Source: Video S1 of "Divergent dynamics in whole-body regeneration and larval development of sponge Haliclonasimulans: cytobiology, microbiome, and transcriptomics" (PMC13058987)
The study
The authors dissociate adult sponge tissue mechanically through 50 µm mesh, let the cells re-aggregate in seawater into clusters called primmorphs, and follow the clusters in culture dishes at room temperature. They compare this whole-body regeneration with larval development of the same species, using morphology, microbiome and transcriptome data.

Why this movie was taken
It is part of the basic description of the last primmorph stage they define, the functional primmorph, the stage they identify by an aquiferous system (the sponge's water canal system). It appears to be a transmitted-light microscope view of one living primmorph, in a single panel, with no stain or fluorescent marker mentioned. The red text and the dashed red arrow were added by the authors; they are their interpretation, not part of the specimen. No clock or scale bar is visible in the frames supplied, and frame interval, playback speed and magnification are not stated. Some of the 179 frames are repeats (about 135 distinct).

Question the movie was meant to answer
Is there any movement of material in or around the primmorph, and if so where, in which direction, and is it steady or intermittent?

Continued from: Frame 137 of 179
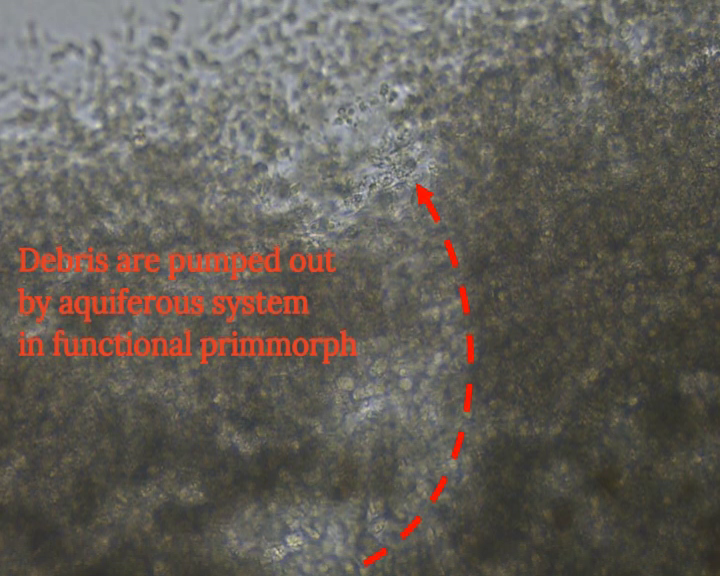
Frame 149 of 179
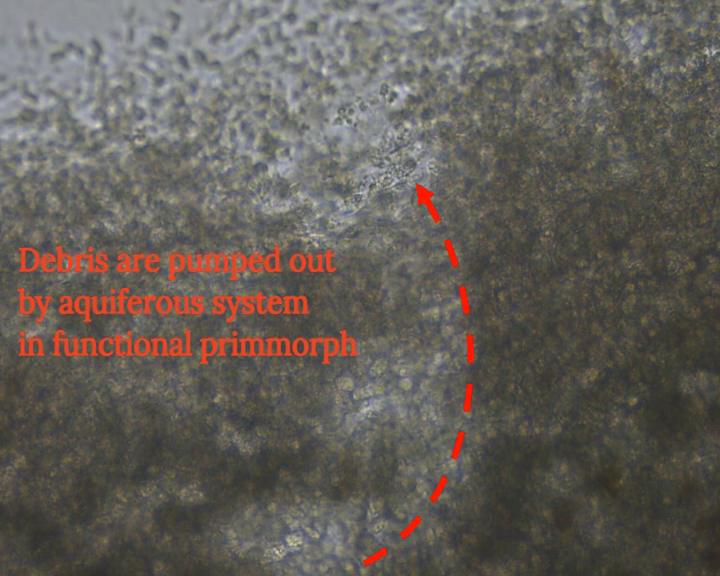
The primmorph expels another grain, while a second one moves along the side of the outlet. A dark grain emerges near the arrowhead around frame 144 and advances outward through the patch of fine debris, on the same route that earlier ones took. This renewed passage in the same direction supports a continuing outflow driven by choanocytes.

The grain beside the outlet instead moves slowly along the tissue edge, away from the arrowhead, by about three cell diameters over the interval. It may lie in a slower side stream spreading from the opening, be caught in an eddy, or be a swimming microbe; its path alone does not decide.

The larger granules nearer the margin hold their pattern, and the fine debris beside the arrowhead shifts slightly without clearing. The thin tissue and loose cells at the margin to one side of the outlet, including a small dark pair, vary only in sharpness and keep their neighbours, so they are attached or lie out of the stream. The body neither contracts nor reshapes its canal.

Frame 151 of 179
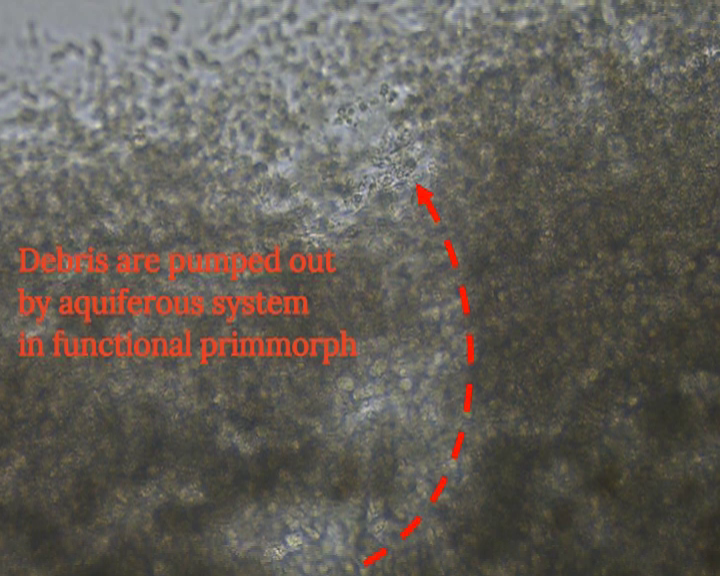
The primmorph's newly expelled grain makes a large outward step between frames 149 and 150, about four or five cell diameters, from the debris patch to the larger granules nearer the margin. It lies there still when the texture refreshes at frame 151. This fast crossing of the gap matches earlier passages, so the stream driven by choanocytes is still strong at the outlet. The grain beside the outlet moves slightly farther along the tissue edge in the same step.

The dense tissue then softens in the last step while cells keep their neighbours, which falls on the same 30-frame spacing as before and so is encoding, not a pulse of pumping. The body neither contracts nor changes its canal's width. The fine debris beside the arrowhead looks a little more open, but because this arrives with the refresh it may be only a change in rendering.

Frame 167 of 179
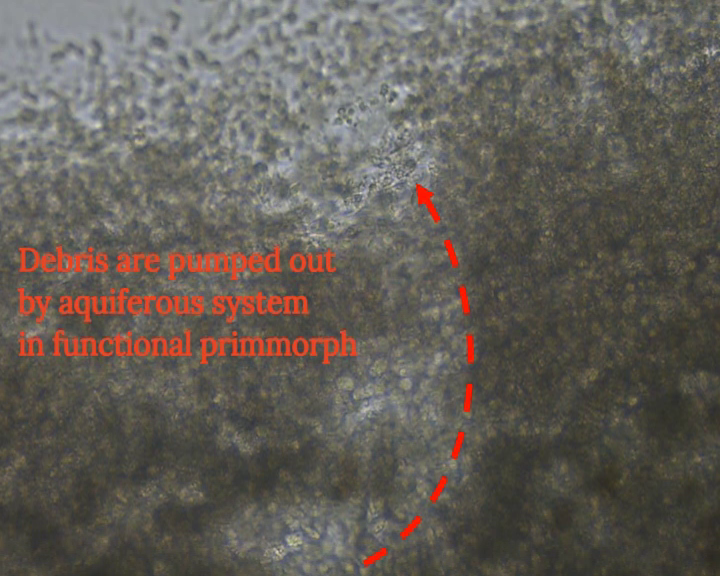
The primmorph's outflow carries the expelled grain on past the larger granules and into the scattered bodies near the edge of the field, where it slows as earlier ones did. The repeated route and the repeated slowing fit a jet driven by choanocytes that spreads as it leaves the canal.

The grain beside the outlet has changed course. It leaves the tissue edge and curves toward the margin around the far side of the gap, by three to four cell diameters and more slowly than grains in the main stream. An eddy fed by the jet would be expected to return water toward the tissue on that side, so this path looks more like a weak side stream going outward, although a swimming microbe cannot be excluded.

The fine debris beside the arrowhead changes slightly without emptying, and the larger granules nearer the margin keep their pattern. Cells in the tissue to one side of the outlet keep their neighbours, and the rounded bodies along the canal stay put, so the body is not visibly contracting.

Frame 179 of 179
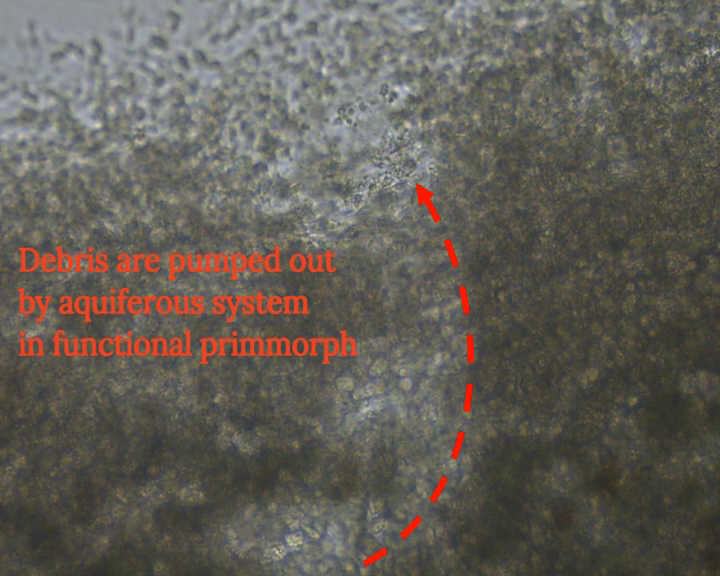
The primmorph ends the movie with the side grain still travelling outward. From the far side of the gap it moves on toward the margin and back toward the main stream, by about four cell diameters, until it can no longer be followed after frame 174. Its curved route around the gap fits a slow side stream joining the outflow, though a swimming microbe could take such a path. No new grain passes through the canal in these frames, which leaves open whether the flow from the choanocytes has changed or simply carries no tracer.

The fine debris beside the arrowhead remains in place with slight rearrangement, while the larger granules nearer the margin hold their pattern. Over the movie this patch has changed gradually and more than its surroundings, so some of its grains are probably stirred by the water passing them, but most have not been flushed away. Dense tissue away from the canal varies only in fine texture and its cells keep their neighbours, so the body is neither contracting nor remodelling.

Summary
A sponge moves water with choanocytes, whose beating flagella draw it through small inlets and drive it along pinacocyte-lined canals to an osculum. In another demosponge, primmorphs build internal cavities first, and these become canals as choanocyte chambers form (PMC8235796). Neither flagella nor chambers are resolved here, but the paler tract under the authors' arrow behaves as a canal.

From frame 1 to 179 the primmorph keeps its outline, tract width and cell neighbours, with no visible contraction or migration. Small dark grains travel along the tract and out of its end. One is probably carried up the tract from frame 7 and crosses the outlet at frames 17–24. Another creeps through the inner part at frames 20–60 with a fainter one behind it. Two more leave at frames 77–104, another enters at the inner end at 112–118, and one more leaves at 144–163. Beyond the outlet, grains slow sharply among the marginal bodies. A further grain curves slowly around the side of the gap at 137–174. Rounded bodies along the tract and larger granules near the margin stay put as grains pass. Widespread texture changes at frames 31, 61, 91, 121 and 151 are encoding, not a pumping rhythm.

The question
Yes, material moves, and its direction is outward: along the tract from the inner end, through the outlet and into the loosely scattered bodies at the margin. The clearest passage is at frames 77–104. Grains advance about a third of a cell diameter per frame in the inner part and roughly one or more per frame in the outer half and across the gap. None followed in the canal was seen to reverse. Grains arrive singly and irregularly, with none followed through the canal between about 121 and 143, but this may reflect the supply of debris and not the flow. Apparent halts coincide with repeated or compressed frames, so whether the current itself is steady or intermittent cannot be decided, and no real speed can be given. A shared path and direction with a still body argue against Brownian motion, contraction and stage drift. Choanocyte pumping is the best explanation, though the movie shows the current and not the cells that drive it.

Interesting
1. Grains move several times faster in the outer half of the tract than near its inner end. The lumen may narrow, or side canals may add water; in demosponges, flow speed depends on the total cross-section available at each level (PMC4237394). The difference is fairly secure, its cause is not. Tracking added beads at high frame rate with optical sections of the lumen would separate the two.

2. Rounded bodies in the tract and larger granules at the outlet hold still while grains pass. They are probably cells of the canal's wall or roof and attached debris, with the stream at another depth. The fine debris beside the arrowhead rearranges gradually but is not cleared, so it may be trapped. Depth-resolved imaging after a brief pulse of fluorescent particles would show which material is in the stream.

3. One grain moves away from the outlet along the tissue edge, then curves outward. It may mark a slow side stream or be a swimming microbe, and a single path cannot decide. Passive beads released there, with flagella reversibly stopped as a control, would show whether water follows this route.

